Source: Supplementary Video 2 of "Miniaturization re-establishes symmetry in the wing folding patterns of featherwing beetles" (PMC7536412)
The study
The authors use electron, confocal and optical microscopy, 3D reconstruction and high-speed video to study how the tiny beetle Acrotrichis sericans (Ptiliidae) folds and unfolds its wings. The wings are about 1 mm long, narrow and fringed with long bristles (setae); at rest they are kept under the elytra (hardened forewings).

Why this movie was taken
It is the high-speed record of wing unfolding; a companion movie covers folding. A live, untreated adult collected in the wild is filmed in a glass and aluminium chamber at 22–25 °C, backed by infrared light, so it appears in greyscale, mostly as a dark silhouette; there are no fluorescent markers. Two synchronized cameras at 90° to each other view the same beetle: upper panel (TOP 45°) from above, lower panel (BOTTOM 45°) from below. The printed clock runs from 0 to 0.071 s over 284 frames, about 0.25 ms per frame (4000 frames per second). No scale bar.

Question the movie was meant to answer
How do the elytra, wings and bristles move as the wings are unfolded, in what order, and how long does it take?

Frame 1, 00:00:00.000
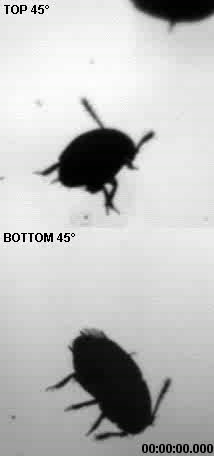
The beetle is at rest with its flight apparatus stowed. Both views show an unbroken oval silhouette, so the elytra are still closed over the back, and no wing blade extends beyond them. A fringe of fine hairs projects from the rear of the abdomen in the view from below. These are probably the tips of the folded wings' setae, too long to fit under the elytra, though abdominal bristles could look similar. The legs are spread and the clubbed antennae are held out from the head, so the animal is probably alert, but nothing yet shows that it has begun to take off.

Each hindwing of *Acrotrichis* is a narrow blade on a stalk, and its fringe of setae supplies most of the working area. At this size air behaves as a viscous fluid, so a bristled wing can act almost like a membrane at much lower mass. In beetles generally, thoracic muscles open the elytra and move the wing base, while the wing beyond it has no muscles. Its outer folds could therefore open through forces passed along the veins, elastic recoil, contact with the elytra and abdomen, or blood pressure in the veins, which has been proposed for larger beetles [PMC4979654]. The two synchronized views should show the order and speed in which elytra, blades and bristles deploy.

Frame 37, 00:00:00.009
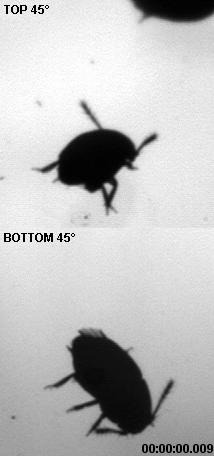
The beetle is still in its pre-opening phase: over about 9 ms the elytra stay closed and no wing blade emerges in either view. The visible feet keep their places, so there is no jump or push-off yet.

The clearest movement is in one antenna. Between about 2 and 5 ms it swings back toward the legs, until from below its thick, bristly club reaches the foreleg it had been clear of. From above, the tip of the same antenna sinks toward the back. The beetle may be sampling the air or drawing the antenna back before opening; the frames cannot say which.

The rest of the body moves very little: the other antenna shifts forward by about 3% of body length and the rear rises slightly from above, so the front may be tilting down. In other beetles, raising the prothorax helps close the elytra [PMC11727282], so lowering it could help free them, but a small postural shift would look much the same and the silhouette hides the locks. The rear fringe has not lengthened; its bristles look more separate mainly because the first frames are blurred by compression. Nothing yet shows that the wings have begun to move.

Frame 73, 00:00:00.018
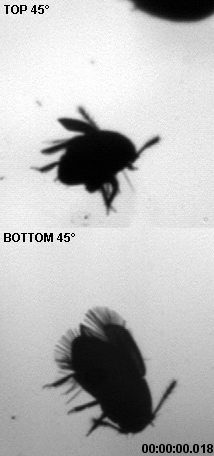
The beetle has begun opening its flight apparatus, and the elytra lead. Both open, slightly out of step. From above, the rear of one elytron starts to lift at about 11.5 ms, creeps up for 3 ms, then springs clear of the abdomen between 14.5 and 15.5 ms and rises only a little more by 18 ms. From below, the elytron of the other side lifts out of the outline at about 12.5 ms, then slows. Thoracic muscles at their bases probably drive both, while the legs largely hold their stance. The sudden jump after a slow start could mean that a lock or a clinging contact gives way.

A hindwing follows the first elytron up, then separates from it at about 14.5 ms and lags beneath as a short, narrow packet, so its blade is probably still folded. Seen from below, the rear fringe lengthens and spreads from about 12 to 13 ms, and setae fan out along the opposite side of the abdomen, with further bristles emerging ahead of the hind leg by about 15 ms. Both wings are therefore being released. Bristle spreading starts almost with the elytra and before the blade is extended, perhaps by elastic recoil once the elytra stop pressing the setae together. Lifting of the wing bases could also fan them passively. This strengthens the reading of the resting fringe as protruding wing setae.

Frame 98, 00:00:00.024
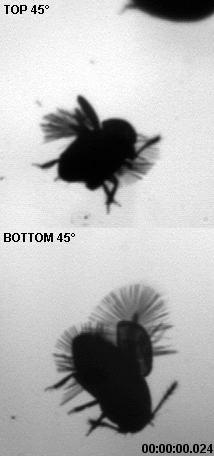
The beetle is still opening its elytra while the hindwings move from release into deployment. The elytron seen on edge from above had not finished at 18 ms: it keeps swinging up and forward to become steeply raised. The other elytron opens in a second quick step between about 18.5 and 19.5 ms, when it turns its broad face into the view from below, so its base probably twists as well as lifts. From about 22 ms its domed end also begins to rise beside the head from above.

The wing packet lags beneath the upright elytron, loosening slowly from about 20 ms. The fastest change comes between 23 and 24 ms, when its setae splay into a broad brush; from below, this wing shows only as a row of bristles along its side of the abdomen. The opposite wing deploys at nearly the same time. Its setae spread beside the head from above and, from below, radiate almost in a semicircle beyond the broad-faced elytron around a short dark shaft, probably part of the blade.

Thoracic muscles probably swing the wing bases, while elastic recoil spreads setae no longer pressed together; drag during the swing could also spread them. No long, straight blade is visible yet, so unfolding is probably incomplete. The legs keep their stance, so wing opening still precedes any push-off.

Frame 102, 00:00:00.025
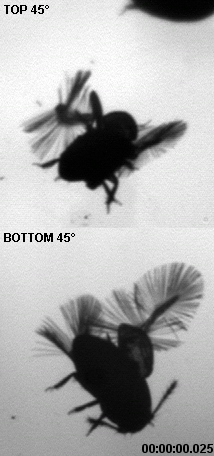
The hindwings now make their fastest change so far: within about 1 ms, both swing clear of the body and begin to lengthen. From above, one wing carries a narrow stalk out from behind the raised elytron to a dense elbow, where its setae split into two diverging bundles. That elbow is probably a remaining fold, with blade segments still at an angle, so this wing is only partly open. The wing beside the head draws out into a long, feather-like shape. From below, the same wing's short shaft becomes a clear axis with setae along both sides and around its tip, supporting its reading as blade.

The upright elytron moves little meanwhile, but the broad-faced one keeps rising beside the head. The abdomen shows no obvious push, and neither elytron visibly presses on a wing. Thoracic muscles probably swing the wing bases, while elastic veins and the wing's inertia help straighten the folds; drag on the setae may hold the outer parts back. The legs still keep their stance.

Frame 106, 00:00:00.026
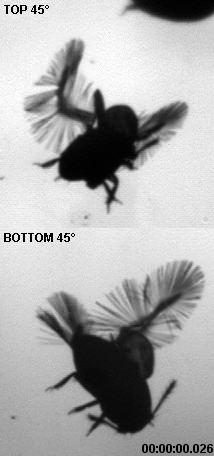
The hindwing behind the upright elytron is now extending its outer part, in less than 1 ms. From above, the stalk keeps nearly the same direction while the segment beyond the elbow lengthens and swings outward, so the bend opens modestly but is still clearly there. The two bristle bundles merge into an almost continuous fringe round the elbow. The outer segment first narrows, then broadens as its setae separate, so it probably twists as well as unfolds; part of the apparent lengthening may be rotation into view.

The opposite wing lifts away from a short rod, probably an antenna. From below, its axis can now be followed closer to its base, while the other wing's fan looks narrower, perhaps because it is turning edge-on.

Because the outer segment moves more than the stalk, elastic recoil of the veins and fold is a plausible driver, though inertia from the basal swing could add to it. The broad-faced elytron keeps turning on the opposite side, but neither elytron nor the abdomen visibly pushes the bend open. The legs hold their stance.

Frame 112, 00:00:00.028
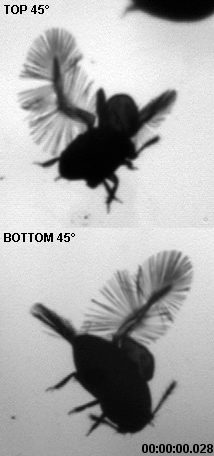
Both hindwings are approaching full spread, and twisting is now as important as unfolding. In the wing behind the upright elytron, the elbow opens further but remains bent, and the setae at the tip open from a tight bundle into a nearly even radial fan within about 1 ms. One small clump near the tip and a narrowing gap in the fringe remain, so its bristles are not yet evenly spaced.

From below, one fan shrinks to a dense brush while the other wing stays broad and its axis becomes nearly straight to the base. Because the cameras are at right angles, the shrinking fan is probably the elbowed wing turning edge-on, not its setae refolding; the wing beside the head likewise narrows from above. Basal muscles probably rotate both wings, while elastic recoil spreads the setae and opens the fold.

The broad-faced elytron also keeps rising, then slows, so elytral opening overlaps wing extension. The legs still hold their stance.

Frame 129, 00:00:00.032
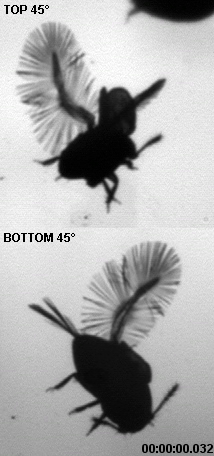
The beetle has moved from rapid deployment to slower positioning of wings that are mostly spread. In the elbowed wing, the fringe evens out into an almost continuous oval. The elbow hardly changes over 4 ms, so the elastic opening has probably slowed or stalled; a few crossed setae near the tip stay tangled.

The opposite wing still moves steadily, swinging up and back in both views. From above it thins to a blade crossing the broad-faced elytron, while from below its fan stays open, supporting rotation rather than refolding. Its axis now curves near the base, so its earlier straightness was partly a matter of viewing angle; a remaining bend or drag could explain the curve.

From below, the elbowed wing's brush splits into narrow prongs, probably differently angled parts of its fringe seen edge-on, so this wing is not yet flat. The broad-faced elytron is also still turning at its base, withdrawing behind the body from below. The legs hold their stance, and no wingbeat has begun.

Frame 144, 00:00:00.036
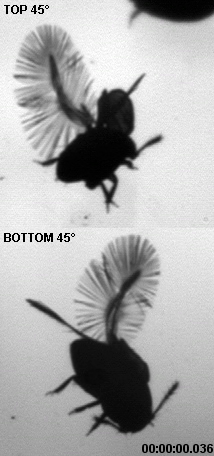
The beetle is raising and turning its wings, with little further unfolding. From above, the elbowed wing keeps its broad oval fringe and its bend eases only slightly. From below, its separate prongs draw together and merge into one slim blade by about 35 ms. The parts of this wing have therefore probably come into nearly one plane, as the last twist relaxes elastically or turns out at the base, though rotation could also line them up in this view.

The opposite wing keeps swinging steadily up and rearward. From above it thins to a line by about 34 ms, while from below its fan stays open, so it is turning edge-on. Its axis stays curved as the whole wing swings, which fits basal muscles turning a blade that is either still slightly bent or curved by nature.

Clumped setae persist in both fringes, so recoil alone has not separated them. From about 34 ms the rear of the abdomen starts to sink in both views and the visible hind leg starts to swing downward with it, so the body is beginning to tip while the wings rise. The other legs hold, the elytra scarcely move, and no wingbeat has begun.

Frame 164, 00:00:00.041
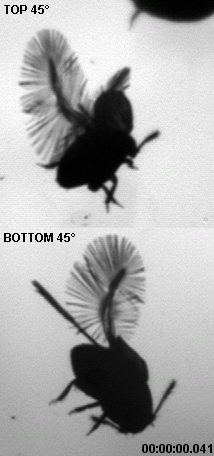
The beetle is still raising its wings, and the two now converge over its back. From below, the slim elbowed wing swings steadily upward while the broad fan of the opposite wing leans toward it, so the angle between them narrows. Basal muscles are probably lifting both wings. In another featherwing beetle the wings clap above the body in flight [PMC8810381], but these have not met.

The opposite wing also passes through its edge-on position. From above, the thin line widens again after about 38 ms into a bristled blade beyond the elytron, with setae emerging beside it. This supports the earlier reading of rotation without refolding. As it turns, crossing bristles appear beside the abdomen at about 40 ms, probably where fringes overlap in view. The elbowed wing's oval narrows slightly from above as it turns too.

The fan's axis stays curved and its clumped setae keep their places, so little unfolding is left in progress. Meanwhile the rear of the abdomen sinks by nearly a tenth of body length in both views between about 33 and 41 ms, and the hind leg swings forward toward the middle leg. The tilt could be a reaction to the wing lift or follow the hind leg giving way. Such a slow, downward movement is no push-off, and no wingbeat has begun.

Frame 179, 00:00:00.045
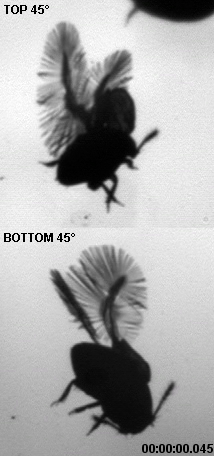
The beetle keeps lifting and rotating both wings toward each other, and the elbowed wing speeds up after about 43 ms. From below, its slim blade swings in toward the fan and broadens as setae emerge along its edges, so it is turning out of its edge-on position. From above, its oval correspondingly narrows. The opposite wing rises beyond the elytron until its axis and part of its fringe show from above. The fringes now nearly meet or overlap in both projections, but that does not establish contact. Basal muscles probably drive this swing, since the blades move largely as units.

Both axes remain bent. This may be a fold not yet opened, but spread wings in the companion folding movie are curved as well, so part of the bend is probably the wing's normal shape. The lattice of crossing setae spreads beside the abdomen, probably because differently angled parts of the elbowed wing's fringe, or the inner fringe of the opposite wing behind it, overlap in view; drag or contact with the body could also bend or cross them. The abdomen stops sinking and begins to rise again from above. The elytra and most legs shift little, and no downstroke has begun.

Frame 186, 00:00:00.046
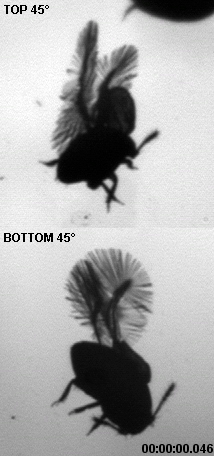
The beetle brings its wings together mainly by swinging the elbowed wing across its back, and fast, while the opposite wing rises only slightly. From below, the elbowed wing passes in front of or behind the fan within about 1.5 ms and opens from a slim brush into a bristled blade. From above, its oval narrows over the same interval, so it is rotating rather than gaining new surface. Basal muscles probably drive this, finishing the lift before a first stroke. The tips remain apart from above, so the overlap seen from below does not mean the outer blades have touched; contact between the inner fringes cannot be excluded.

The elbowed wing is also twisted along its length: its outer part is nearly edge-on from above while the fringe beside the abdomen stays broad. Drag on the fast-moving setae or a remaining fold could explain this. The crossed setae there travel with the wing, so they are not firmly caught on the body. The elytra and legs hold, and no downstroke has begun.

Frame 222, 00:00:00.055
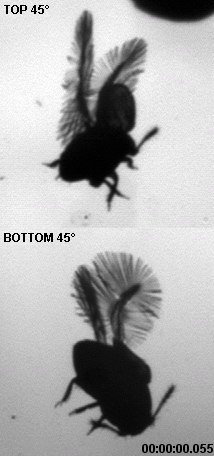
The beetle has slowed sharply and is now adjusting wings that are held raised, so the fast convergence did not lead straight into a stroke, as I had suggested. Over 9 ms the wings part slightly. From below, the elbowed wing withdraws from its overlap with the fan and narrows, while the fan's outer axis tilts the other way. From above, the opposite wing reaches farther beyond the elytron, opening a gap spanned by fine setae. Adhesion or tangling has therefore not locked the blades together, though contact between a few setae remains possible.

Featherwing beetles and their relatives flap at 140–210 Hz, about 5 to 7 ms per beat [PMC12403095], so this drift is probably too slow for a downstroke. Basal muscles may be setting wing pitch, or the blades may be relaxing elastically after the swing. The elbowed wing looks straighter and slimmer from above, but turning could explain this. The fan's bend and the lattice of crossed setae persist; with the wings nearly still, they may be the resting shape and an overlap of fringes as easily as unfinished unfolding. The elytra stay open, the abdomen settles back, and the hind leg begins to draw further in near the end.

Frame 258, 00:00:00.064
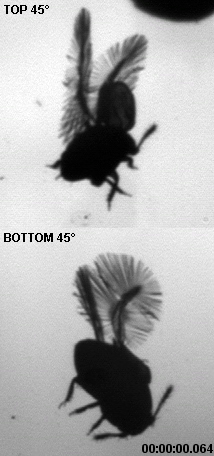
The beetle is holding its wings raised while an antenna and a hind leg move. For about 9 ms both blades keep nearly the same spread and angle, shifting only slightly along with the body, so the basal muscles are probably maintaining this position. The earlier parting has therefore almost stopped, and no downstroke has begun.

The clearest movement is in the antenna that has lain across the foreleg since the elytra opened. From below, its bristly club swings forward again, clears the foreleg and ends up held out beneath the head, reversing the sweep made before opening. The beetle may be sampling the air or bringing the antenna into a flight posture; the frames do not decide. The hind leg also draws in toward the middle leg until about 60 ms and then stops, while the middle and front feet keep their places. That slow movement could balance the raised wings or reset the footing, and it is not a jump.

The bends in both wings, the clumped setae and the crossed lattice all persist. Any elastic opening has apparently gone as far as it will in still air; whether the remaining bend is a fold or the wing's normal curve cannot be told from this interval.

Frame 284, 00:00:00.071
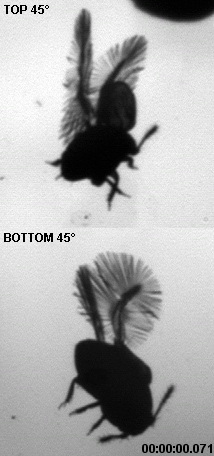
The beetle holds its wings raised to the end of the record, and over the last 7 ms only small adjustments occur. From above, the short stalk of the elbowed wing gradually looks broader near its base, while the blade beyond it scarcely moves. Basal muscles are therefore probably fine-tuning the hinge, though a slight turn of the stalk would look similar. From below, a tiny projection beside the body disappears, perhaps the edge of an elytron or the tip of a far-side leg slipping behind it. The antenna held beneath the head keeps swinging slowly away from the legs, while the visible feet stay almost still, so there is no push-off.

The bends and crossed setae persist in both fringes, so any elastic unfolding has ended with blades that are still curved. Overall, the elytra led at about 12 ms, setae began to spread almost with them and before the blades lengthened, and most extension came between 23 and 28 ms. Raising and rotation continued to about 46 ms, followed by holding. Deployment here is thus separate from flapping: no downstroke or take-off is recorded.

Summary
The beetle releases, extends and then raises two folded bristled wings in three overlapping phases. It stays closed for about 11 ms, with bristles, probably wing setae, projecting behind the abdomen, while one antenna swings back. Both elytra start to lift at about 12 ms, slightly out of step and in jumps. The one seen on edge from above springs clear at about 15 ms and is steep by 24 ms; the broad-faced one keeps turning until about 30 ms. The hindwings are still narrow packets when released, and their setae fan out (mainly 23–24 ms) before the blades lengthen (about 24–28 ms).

Thoracic muscles probably raise the elytra and swing the wing bases. The outer wing has no muscles in beetles generally, so elastic recoil of veins and setae, helped by inertia, probably opens it; drag and blood pressure could contribute, and the abdomen makes no obvious push. The fringes even out by about 32 ms. The wings then rotate and rise as units while the abdomen dips and a hind leg swings forward. They converge over the back by 46 ms, part slightly by 55 ms, and are held to 71 ms. Both axes stay bent, and no wingbeat or take-off is recorded.

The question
The elytra lead, at about 12 ms; the setae start spreading at 12–13 ms and splay fastest at 23–24 ms; the blades extend mainly at 24–28 ms. Frames at 0 and 25 ms show the stowed and half-open states, and 32 ms shows nearly full spread, about 20 ms after opening began. Raising ends near 46 ms, about 34 ms after opening began; 71 ms shows the held posture.

The movie answers order and duration clearly for this one beetle, but mechanism only partly. Silhouettes hide the folds under the elytra and the hinge, rotation can mimic unfolding, and one event gives no measure of variation.

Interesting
First, the setae fan before the blade extends. Bristles may be sprung shut by confinement and spread on release, independently of the folds. I am fairly sure of the order, unsure of the cause. Lifting the elytra of freshly killed beetles, in air and in vacuum, would separate recoil from muscle and drag.

Second, both axes remain bent and some setae clumped through about 25 ms of holding. The spread wings in the companion folding movie are curved too, so the bend is probably at least partly the wing's normal shape. The lattice of crossed setae may be no more than overlapping fringes. Comparing three-dimensional wing shape before and after the first strokes would show whether any fold remains.

Third, the wings are raised, nearly meet, part and are held without flapping. A rhinoceros beetle, by contrast, starts to flap before its hindwings are fully extended [PMC11727282]. Deployment and flight may be separately controlled in this beetle, or this may be an abandoned take-off. I am confident of the pause, unsure of its purpose. Longer recordings of many beetles, with muscle recordings in a larger beetle, would help.

